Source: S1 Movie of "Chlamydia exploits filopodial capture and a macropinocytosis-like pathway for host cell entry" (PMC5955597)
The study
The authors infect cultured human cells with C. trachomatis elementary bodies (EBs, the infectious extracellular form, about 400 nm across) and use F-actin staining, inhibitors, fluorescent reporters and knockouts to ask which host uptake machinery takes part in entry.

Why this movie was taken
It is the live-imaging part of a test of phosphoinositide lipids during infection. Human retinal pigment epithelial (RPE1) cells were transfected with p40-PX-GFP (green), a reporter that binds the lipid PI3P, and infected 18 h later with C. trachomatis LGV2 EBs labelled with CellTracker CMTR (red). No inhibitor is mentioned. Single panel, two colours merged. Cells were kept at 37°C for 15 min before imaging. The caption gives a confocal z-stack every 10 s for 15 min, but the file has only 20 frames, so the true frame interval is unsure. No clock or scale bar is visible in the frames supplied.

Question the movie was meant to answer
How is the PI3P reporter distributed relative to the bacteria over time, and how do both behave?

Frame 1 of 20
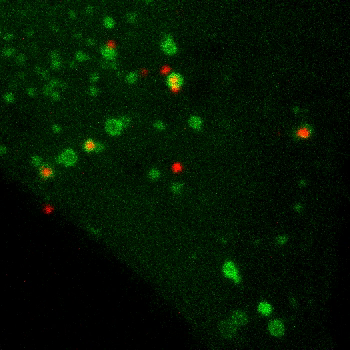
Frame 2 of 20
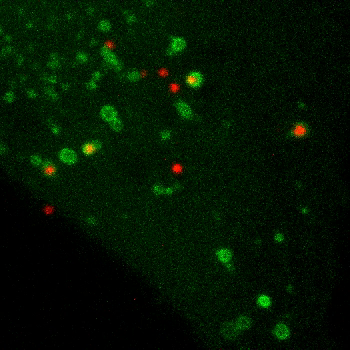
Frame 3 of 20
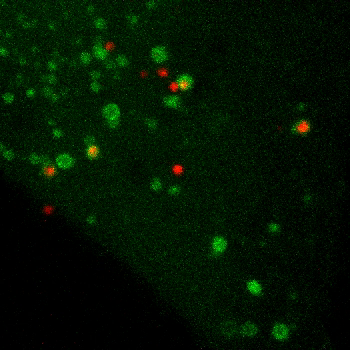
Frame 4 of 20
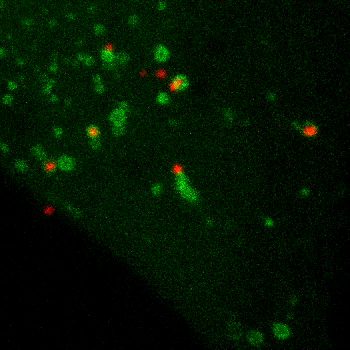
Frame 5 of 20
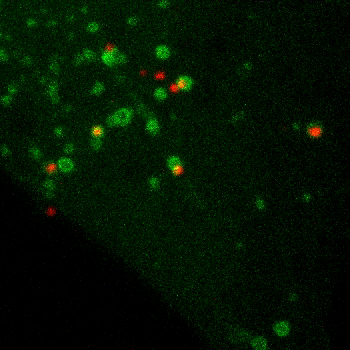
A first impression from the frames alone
One EB vacuole loses most of its PI3P early and does not regain it, while adjacent PI3P compartments keep theirs. Seen: the marginal EB's reporter halo falls all round, mostly over frames 1-7, and only a trace is left by frame 20. EB-free vesicles within a few EB widths, the central and far coated EBs, and the EB's own dye fade far less. Known: PI3P can be lost by conversion to PI(3,5)P2, by 3-phosphatases, or by loss of Vps34 activity. Inference: the vacuole is leaving a PI3P-positive stage on its own schedule. The alternatives are a small depth shift that affects a thin coat more than the EB dye, or masking of PI3P by competing effectors. It is the only dated lipid transition in the movie, but it rests on one EB.

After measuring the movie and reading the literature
One Chlamydia vacuole loses its PI3P coat early
In one live movie of a human cell, one of four coated Chlamydia particles loses about half to two thirds of its reporter for the membrane lipid PI3P within the first third of the movie and does not regain it; some bacteria-free vesicles also lose part of theirs, but later.

The tests that would settle this cannot be run here: there are no z-planes, no second PI3P probe and no PI(3,5)P2 or Rab7 marker. What remains is one EB of four coated ones, in one cell and one movie.

PI3P marks early endosomes. The first reader saw its reporter fade from the EB nearest the cell margin. The pixels confirm it. The ring above cytosol falls from 54 to 22 in frames 1-7 and to 11-16 by the end. Corrected for bleaching, it decays with a time constant of 4.2±0.4 frames to about 29% of its start; other measures leave 35-50%. It falls in all sectors and leaves a residue above red-to-green leak.

Among the other coated EBs, two end at 1.02 and 0.93, and the cluster EB drifts to about 0.7 within each of two stretches. "Adjacent compartments keep theirs" holds early but not throughout: three nearby or same-edge vesicles are near their start through frames 7-9, yet two of five EB-free vesicles end near 0.6. Several EB-free vesicles at some time fall to 0.56-0.71 within six frames, close to the EB's 0.53. The EB's loss is the earliest and most lasting, but its rate is not exceptional.

Defocus is unlikely, as the dye neither broadens nor fades more than bare EBs. A departing vesicle is less likely than it first looked: in frame 1 green and red centres coincide within 0.2 px, though frames 2-3 show a 0.9-1.0 px offset toward a small bulge. Vesicles merely passing give swings that reverse.

S2 frames ten apart match Fig 6C panels 100 s apart, so S2 ran at about 10 s and the captions' intervals look swapped. By inference S1 ran at 49 s, and the decay took a few minutes.

Ordinary maturation, unsynchronised between vacuoles, fits best. Whether PI3P is converted, dephosphorylated, no longer made or masked is untested, as is any bacterial role.

The source paper says the reporter "persisted" and shows only fixed cells for PI3P. Vaccinia macropinosomes lose PI3P as they mature, while C. pneumoniae vacuoles are said to keep it for an hour. What is new is a single-vacuole time course in C. trachomatis: a lead worth following in many EBs, not a rule.

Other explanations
1. Depth or focus shift (about 10%). For: only one plane or projection is in the file. Against: EB dye width is steady and its total fades like bare EBs; vesicles a few EB widths away stay near start through frames 7-9. A thin coat could still be more sensitive than the dye.

2. Bleaching (under 3%). Against: cytosol has lost 11% by frame 7, the coat 58%.

3. Membrane removal, or an unresolved PI3P vesicle leaving (about 12%). For: a small green bulge lies beside the EB in frames 1-4 and the big vesicle touches it in frames 4-5; green is offset 0.9-1.0 px from red in frames 2-3, toward that side. Against: in frame 1, when the coat is brightest, the offset is 0.2 px and sectors are even, 48-69. A vesicle stacked above or below is not excluded. Contact alone gives large reversible swings on two other EBs: -1 to 116 on the upper EB, 0 to 90 on the lower cluster EB.

4. Probe displaced by other PX or FYVE proteins (about 5%). Untestable with one probe.

5. Ordinary fluctuation of PI3P on any vesicle, with no stage transition (about 8%). For: comparable falls on EB-free vesicles. Against: no recovery over frames 7-20.

Chlamydia-driven removal is a subset of the best explanation (about 8%): nothing here separates it from host maturation.

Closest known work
Nearest: PMC4973667 (opened at keywords). Vaccinia macropinosomes in HeLa gain PI3P, then lose it as they mature (about 16% of virions in PI3P-positive vacuoles at 15 min, under 8% at 60 min). Same: PI3P loss from a pathogen's uptake vacuole. Different: virus, population fractions.

PMC5560749 (opened at keywords): C. pneumoniae vacuoles are PI3P-positive live, and their PI3P/Rab5/EEA1 identity is called stable for the first hour. Same: live PI3P reporter on a chlamydial vacuole. Different: species, stable PI3P.

PMC10309190 (opened at keywords): partial 2xFYVE drop on a Dictyostelium phagosome as PI(3,5)P2 rises. Different: amoeba, yeast cargo, second lipid measured.

PMC3260314 (opened at keywords): timed waves of phagosomal PI3P in C. elegans. Different: apoptotic cargo, PI3P returns.

PMC5003867 (abstract opening only): PI3P stays on the Salmonella vacuole through early maturation.

Left as new: one single-vacuole time course of PI3P reporter loss for C. trachomatis. Searches found no such report, within openly licensed titles and abstracts.

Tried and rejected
Automatic linking of green vesicles gave 45 tracks with identity swaps in crowded areas; hand-seeded tracks replaced it. The script failed on the central EB in a check and used hand positions in a check. Leak was tested on bare EBs. Up to about 30% of core red pixels are saturated on the far and bare central EBs in early frames, so their dye fading is underestimated; the marginal EB is little clipped. An off-side clinging vesicle was tested by green-red offset and sectors. The idea that the EB's rate of loss is unlike any EB-free vesicle was tested and not upheld. The two cluster or upper EBs with swinging green were excluded from the coated count as contact with passing vesicles. S2 cannot test repetition.

